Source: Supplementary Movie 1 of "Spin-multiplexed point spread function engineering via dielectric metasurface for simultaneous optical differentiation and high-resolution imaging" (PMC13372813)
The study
The authors build flat, single-layer lenses (metasurfaces) of silicon nanopillars that form an image and at the same time apply a spatial differentiation to the light field. The order of differentiation is chosen by the circular polarization of the incoming light. They test the devices on resolution charts, fixed patterns and cells.

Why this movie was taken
It is a live-cell test of device MS1, filming live Euglena cells (species not given). No stain or fluorescent marker is mentioned; images are greyscale. With left-handed circularly polarized (LCP) input, MS1 works in 0th-order mode, comparable to ordinary bright-field imaging. With right-handed (RCP) input it works in 1st-order mode, where brightness reports how steeply the light field's amplitude or phase changes across space. A title card showing the optics introduces the 0th-order part and says it is played at 3x speed; the 1st-order part seems to follow separately, with its own clock in seconds (order and speed there are inferred). Recorded at 30 frames per second. No scale bar is visible in the frames checked.

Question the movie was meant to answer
What can be seen of live, unstained Euglena cells over time in each of the two imaging modes?

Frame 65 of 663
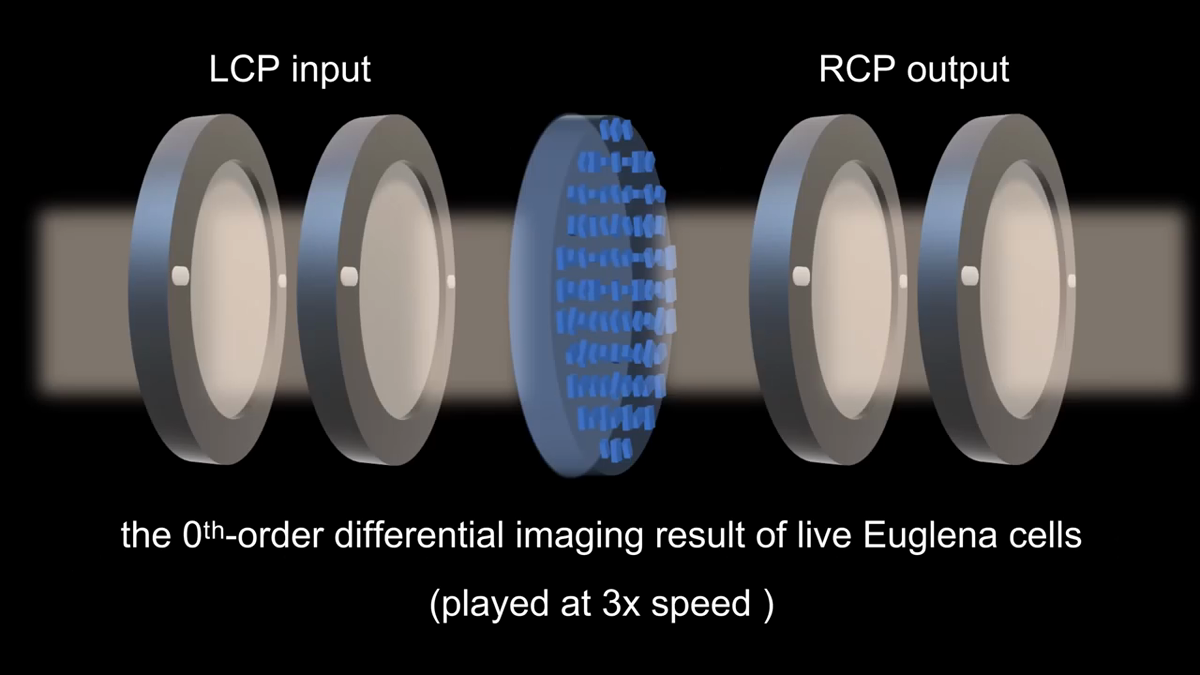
The system is live Euglena, single-celled flagellates that each combine swimming, light sensing and photosynthesis, though no cell is in view yet. From other work, a typical Euglena is bounded by a pellicle, helical protein strips beneath the plasma membrane that slide on one another over microtubules. Sliding lets the cell round up, bend and squirm (metaboly), while one long emergent flagellum, beating from the anterior reservoir, pulls it forward as it rolls. A photoreceptor containing photoactivated adenylyl cyclase, near the flagellar base and shaded by the eyespot, steers the cell relative to light. It absorbs through a flavin, and strong blue light can make a swimmer stop and rotate on the spot (PMC5325543), so the wavelength of the imaging light, not given here, decides whether the cells sense it. Chloroplasts and paramylon, a dense β-1,3-glucan store, fill much of the body.

Without stain, contrast must come from these parts: pigments absorb, while paramylon, pellicle and cell edge refract and delay light. The 0th-order mode should mainly show absorbing and scattering bodies, and the 1st-order mode should pick out boundaries where amplitude or phase changes steeply.

This frame is a title card showing LCP input and RCP output and announcing 0th-order imaging at 3x speed, so the cells' shape, motility and health are still unknown, and any movement that follows will look three times too fast.

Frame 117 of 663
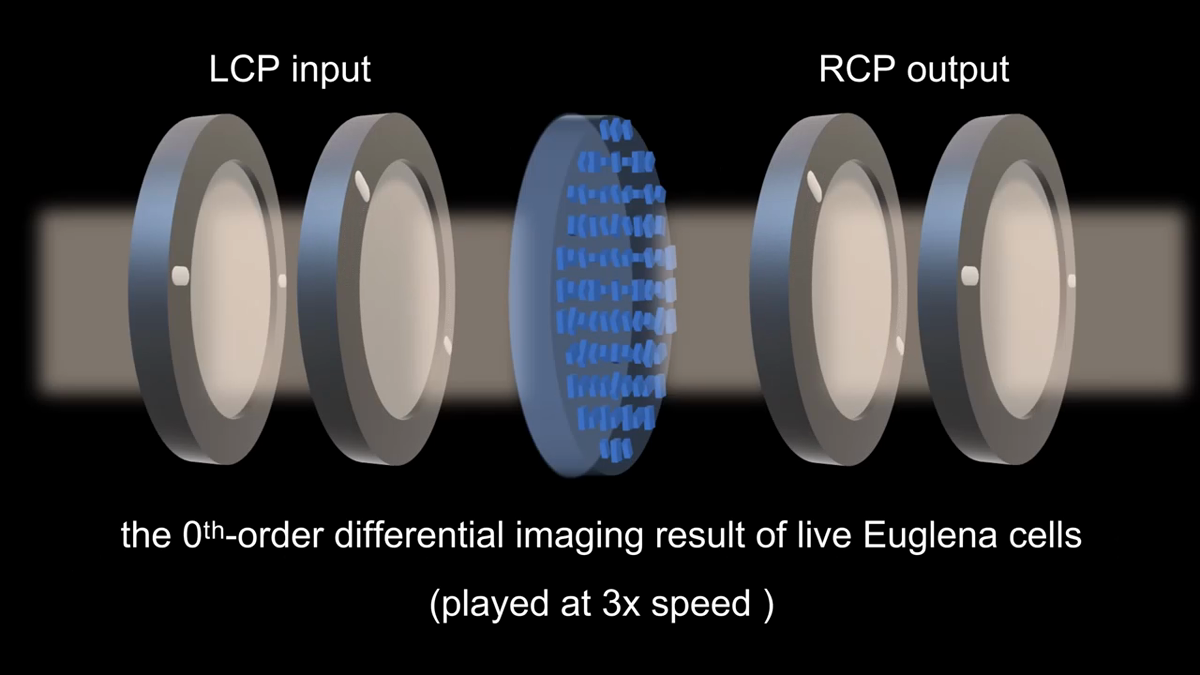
No Euglena cell has appeared yet, so this interval says nothing about swimming, metaboly or health. The title card only shows the inner optical element on each side of the metasurface, probably a quarter-wave plate, turning relative to its fixed outer partner to set circular polarization.

That choice could matter to the cells. In other work, the Euglena photoreceptor is dichroic, absorbing more strongly along one axis, and cells can orient their swimming to linearly polarized light. Circular light has no preferred transverse axis, so if it reaches the cells in that state, it should give them no such axis to align to, though its brightness and direction could still steer them. Paramylon granules are crystalline and birefringent, so they might also alter the polarization of light passing through a cell and slightly change its contrast. Both points are expectations to test once cells come into view.

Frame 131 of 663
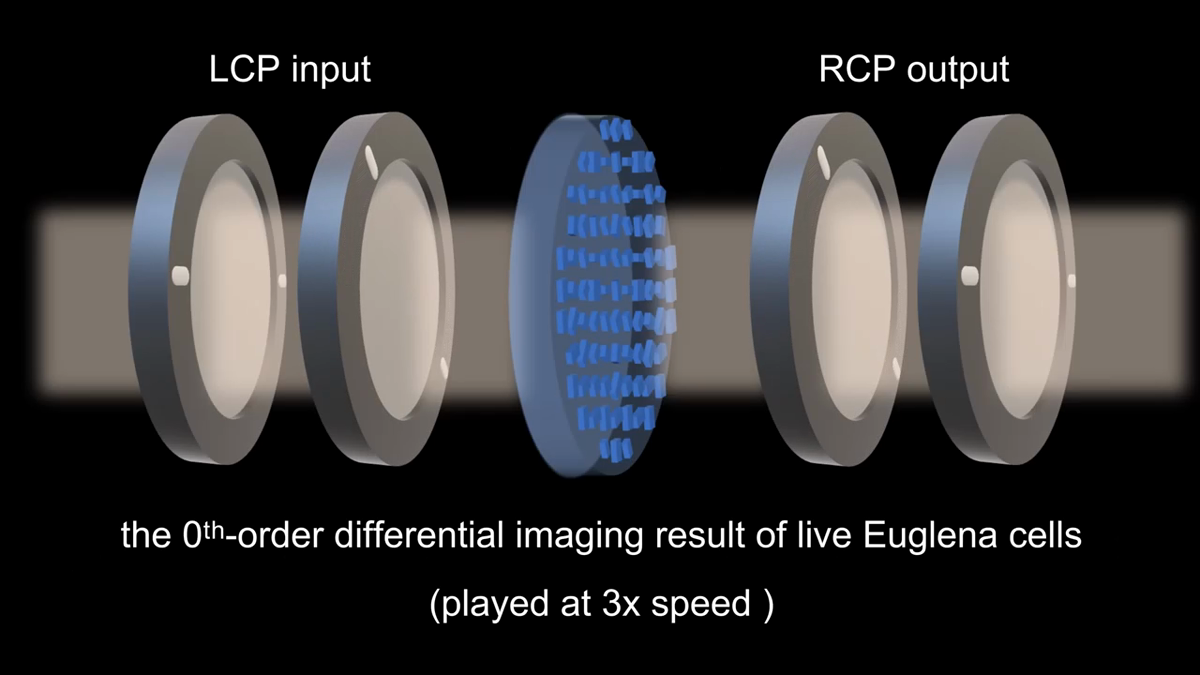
The Euglena cells are still out of view, so these frames say nothing new about their movement, shape or health. The title card's animation only continues turning the inner element on each side of the metasurface, and it does not show where the cells sit in the light path.

The announced 3x speed limits which cell behaviours the coming clip could reveal. If it plays at 30 frames per second, successive images would be about 0.1 s apart in the cells' own time. In other work, the Euglena flagellum beats tens of times per second, too fast to follow at that spacing. Body rolling, at roughly one or two turns per second, should be just traceable, and metaboly, which takes seconds or longer, should be easy to follow. Swimming will therefore probably have to be inferred from the cell's displacement and rolling, not from the flagellar stroke.

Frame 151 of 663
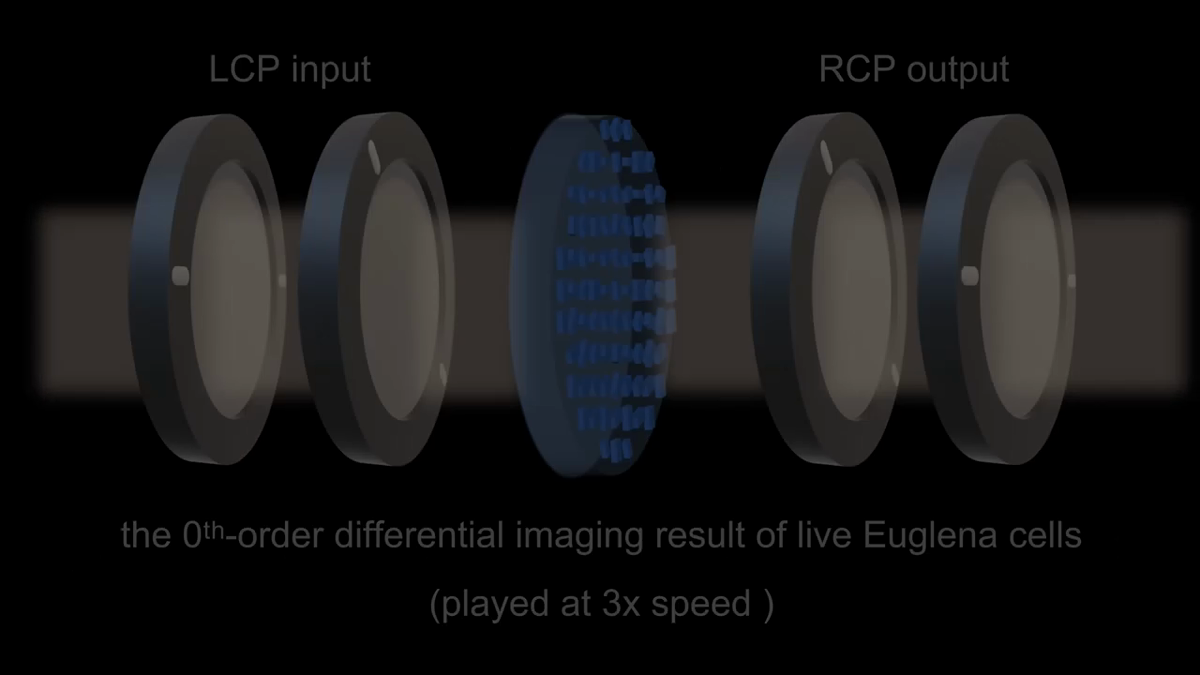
The Euglena cells have still not appeared, so their shape, movement and health remain unknown. The title card simply stops turning its optics and fades toward black. The fade is a video edit, not dimming of the light on the cells, so it should not be read as a light-off stimulus. That distinction matters because, in other work, a sudden drop in light makes swimming Euglena turn or tumble (the step-down photophobic response).

When cells do appear, the first test of live activity will be whether each follows its own path or changes its own outline. Independent paths, especially with rolling, would point to flagellar swimming, and bending or rounding in place would point to pellicle sliding. If all cells shifted together without changing shape, flow or stage drift would explain it better.

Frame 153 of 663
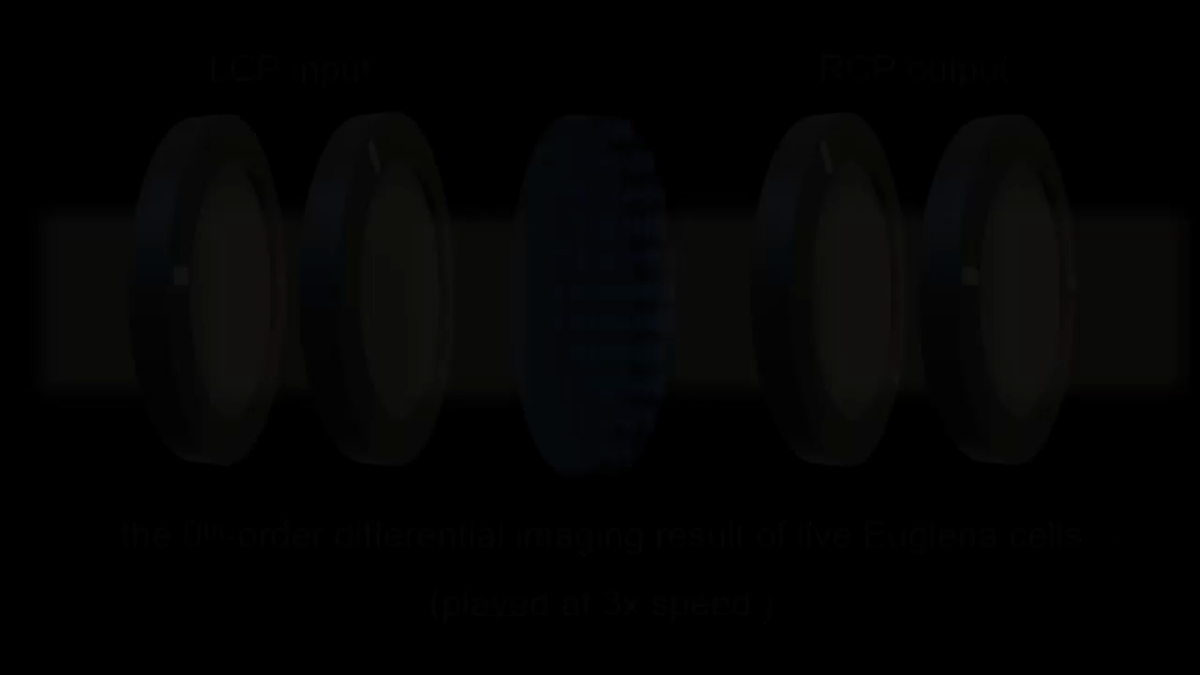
The Euglena cells are still out of view, so this interval adds nothing about their swimming, shape or health. The title card only completes its fade almost to black, which is the same edit described before and not a change in the cells' light.

The cut does mean that the first image of the cells will not mark the start of their response to illumination. They may already have been under the imaging light for an unknown time. In other work, Euglena gracilis switches from straight swimming to on-the-spot rotation within 2 s of strong blue light, and the response relaxes over about three hours of repeated tests (PMC5325543). If the imaging light includes blue, any rounding, turning or steady swimming seen at the outset could be an adapted state, a lingering response or unstimulated behaviour, and the movie alone probably could not separate these. If it is a longer wavelength, the photoreceptor should hardly sense it.

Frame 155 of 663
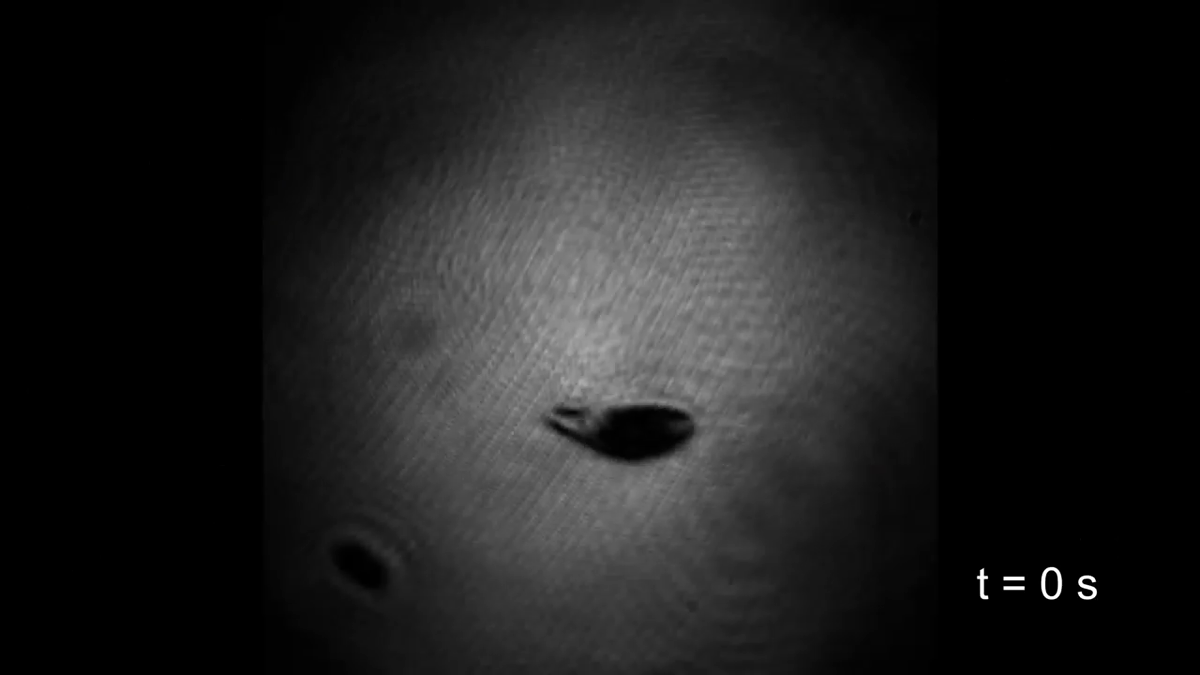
The first Euglena cell is now in view, with its contents unevenly packed: one broad, rounded end is almost opaque, while the other tapers to a paler point whose clear interior is outlined by dark margins. Chloroplast absorption and scattering by chloroplasts and paramylon probably darken the swollen part. The narrow end seems to hold fewer of these bodies, so light passes through and its boundary shows mainly by refraction.

The pale region might be the anterior reservoir or the tapering tail, and no flagellum or eyespot is resolved to decide which end leads. A missing flagellum is not evidence of loss, since it is very thin. The bulge could be the cell's resting shape or one moment of metaboly.

A smaller oval body with diffraction rings is probably a second cell at another depth. With the clock at t = 0 s, this single view establishes shape but not yet movement.

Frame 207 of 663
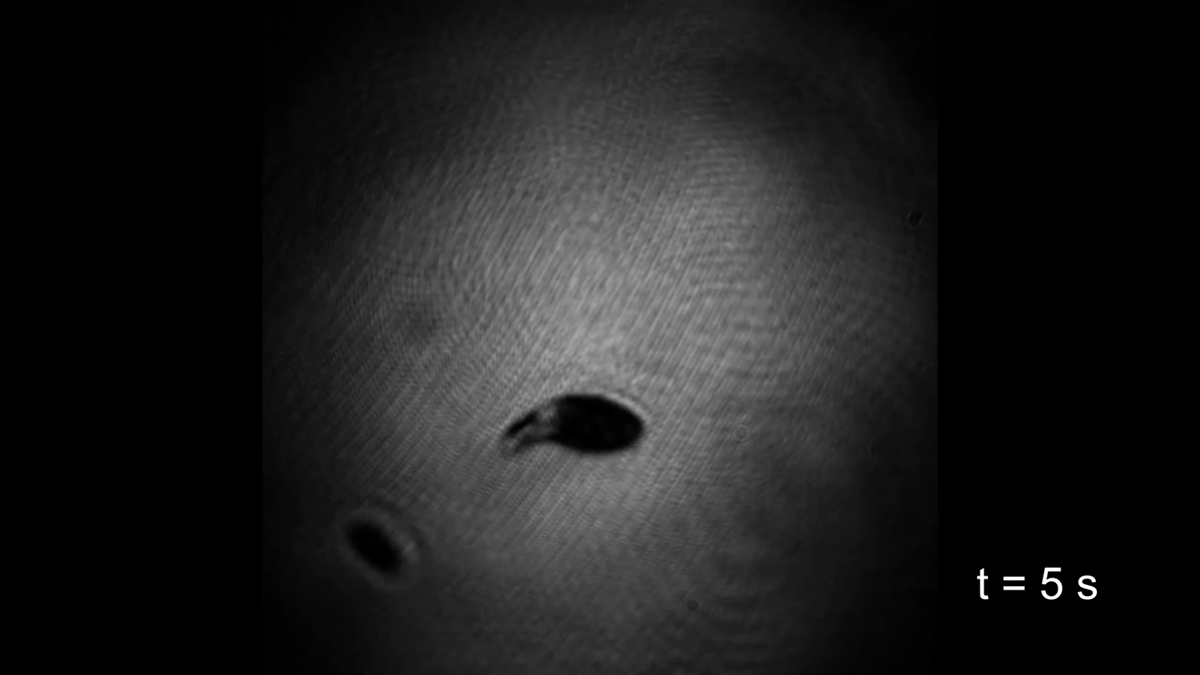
The larger Euglena is alive and performing metaboly. It pulls into a near-sphere within about 1 s, then re-extends its narrow end over the next few seconds, and by 5 s that end is bent to one side. The rounded body is also wider than before, so active contraction fits better than an elongated cell merely tilting end-on. Pellicle strips probably slide over one another, trading length for girth while volume stays roughly constant; in other work, motor proteins and calcium are implicated. Pale patches shift within the dark mass, probably as organelles rearrange or the cell rolls.

The stroke is asymmetric. Rounding mainly draws the broad end in, while extension mainly pushes the narrow end out, leaving the cell about a third of a body length farther toward that end. This makes the narrow end probably anterior. The unresolved flagellum may contribute, and the trigger is unknown. The smaller cell keeps its oval shape and shifts slightly another way, arguing against shared drift.

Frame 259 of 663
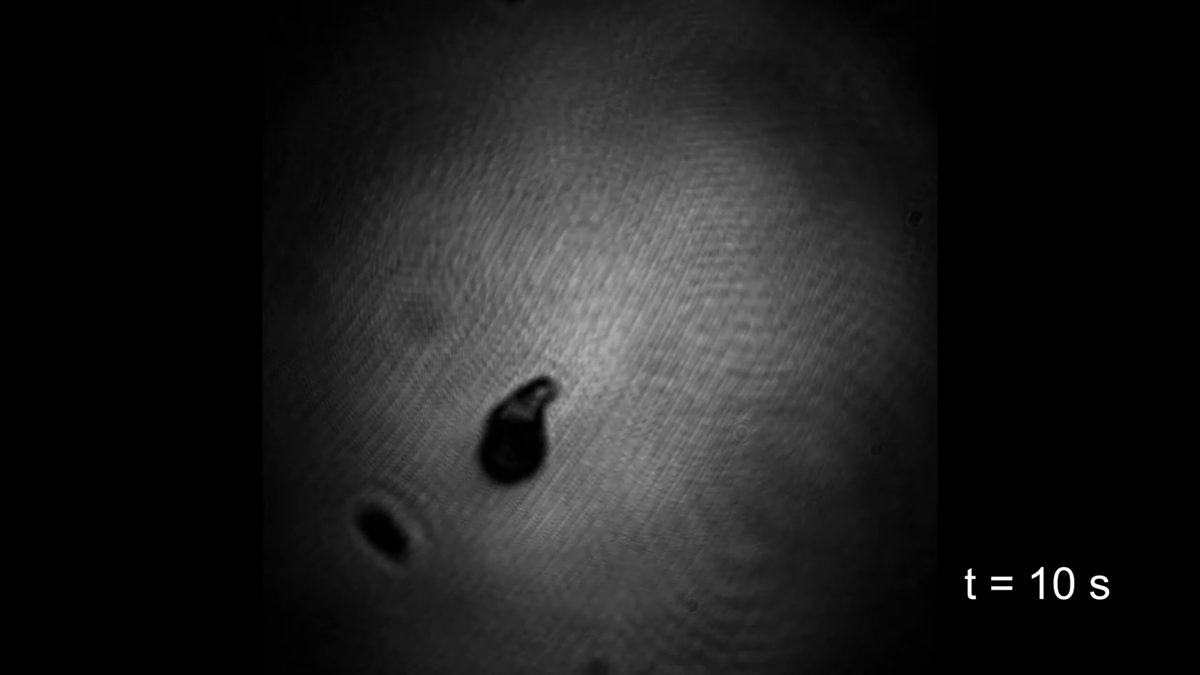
The larger Euglena repeats its metaboly cycle, and this time it turns its whole body while contracted, so the first rounding was not a one-off response. It shortens by 6 s, is nearly spherical around 7 s, stretches out again by 9 s, then shortens and thickens by 10 s with its pale end bent sideways. Pellicle sliding, reversing every few seconds, probably drives the shape changes. The pale zone almost vanishes as the cell rounds and reopens as it extends, so the dense chloroplasts and paramylon probably pack across it and then settle back into the wider part.

The taper pointing away from the old tip at about 6 s is most likely the former broad end. The body swings through about 130° in roughly 0.6 s, and the blunted narrow end remains as a small knob that keeps turning the same way until the pale end re-emerges there, about 210° from its starting direction. An unresolved flagellum could drive so fast a turn, with uneven contraction helping. After the swing the body shifts mainly toward its broad end, by roughly half a body length, which weakens my earlier view that the narrow end is anterior and leads. The smaller cell stays oval and drifts slightly the other way, again arguing against uniform flow.

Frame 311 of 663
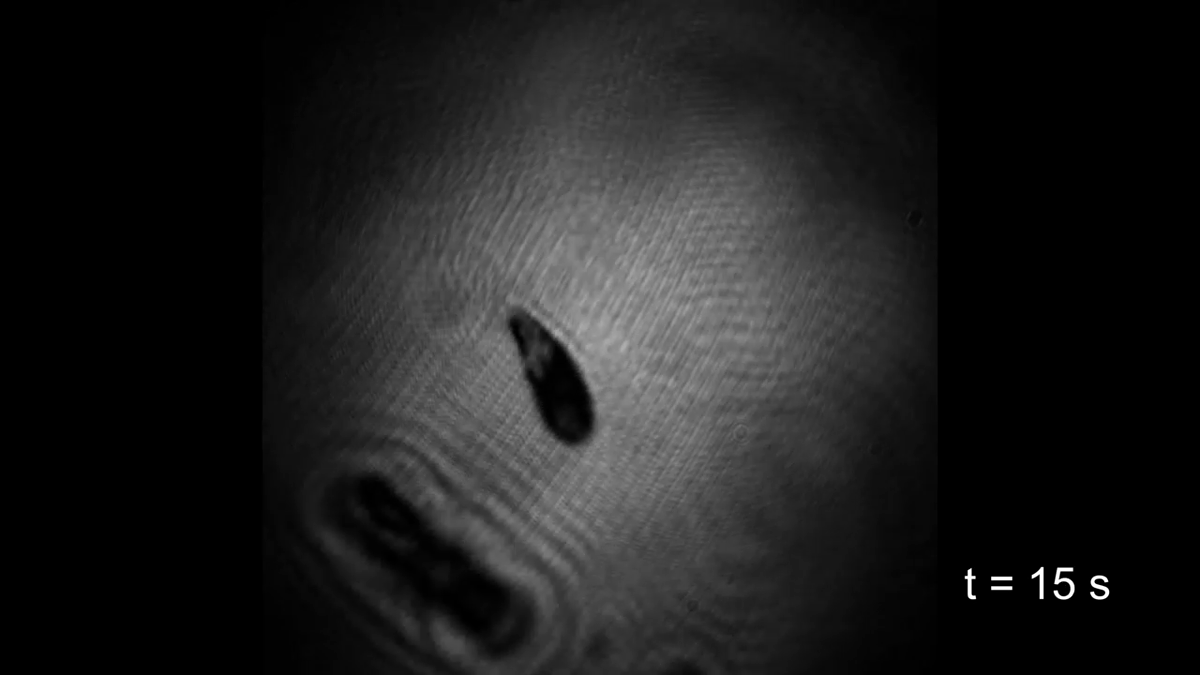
The larger Euglena goes through another metaboly cycle, and this time it comes out pointing a new way. It straightens its bent pale end by 11 s, rounds up at about 12 s, stays compact through 13 s, then stretches by 15 s into its slimmest shape of this interval. The roundings near 1, 7 and 12-13 s suggest a loose rhythm of pellicle sliding. The narrow end first reappears as a blunt knob and then swings through roughly 80° in about 1.4 s as it lengthens, so much of the turn comes during re-extension, when a short body can pivot in little space. As it extends, the body also moves partly toward that end, leaving its polarity unresolved. In the last 0.4 s it begins to swing back by nearly 30°.

A much larger elongated body, ringed by diffraction, enters from the edge of the field beside the smaller oval just after 15 s and overlies it within about 0.4 s. It is a second, out-of-focus Euglena that swam in, and defocus may exaggerate its size. The smaller cell is still an oval beside it when it first appears.

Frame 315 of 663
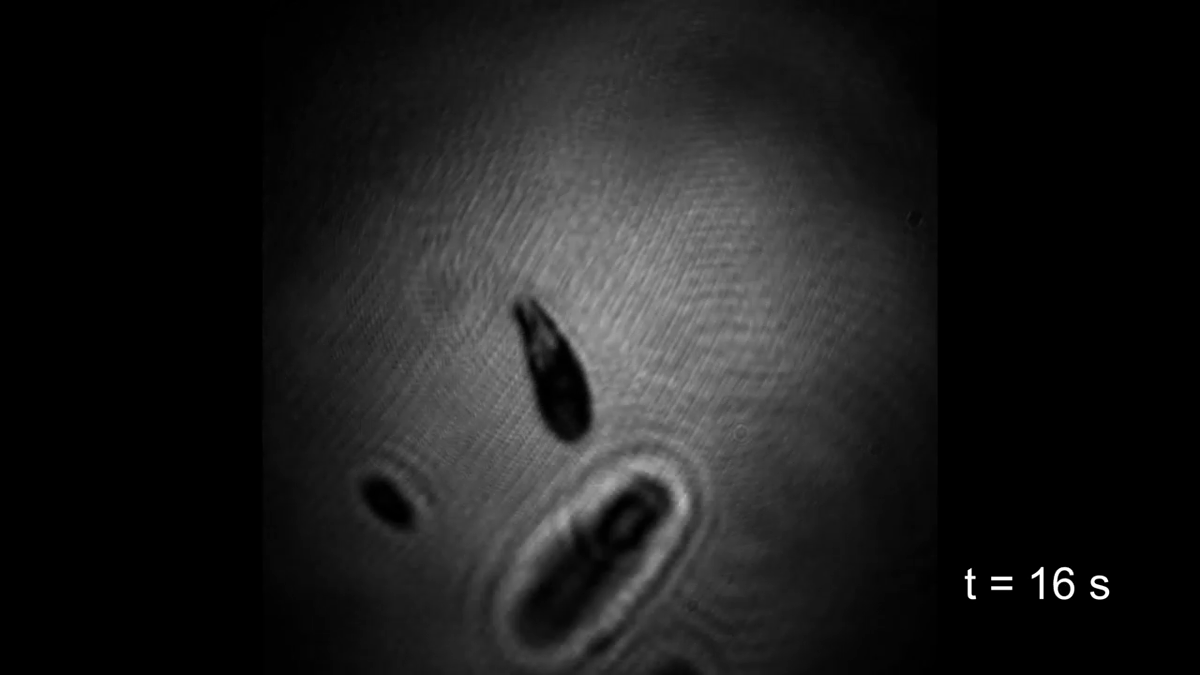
The large out-of-focus Euglena is swimming and steering, in clear contrast to the in-focus cell, which stays nearly in place. In about 0.4 s it leaves the smaller cell's position, swings its long axis through roughly 90° and ends up near the metabolic cell's broad end. It travels about 0.7 of its apparent length, far too fast for pellicle sliding, so a flagellum most likely drives it, although none is resolved. Its body stays long, so the turn comes from steering rather than rounding up. A light or contact response is possible, but nothing here shows the trigger. Its changing halo suggests it also changes depth.

The smaller cell reappears as the same oval, supporting the idea that the swimmer merely crossed over it.

The metabolic cell lengthens by a few percent as its pellicle slides, and it continues the swing it had already begun, but only by about 5°. As the neighbour comes close, the turn therefore slows, giving no sign yet of a push. The two cells may lie at different depths.

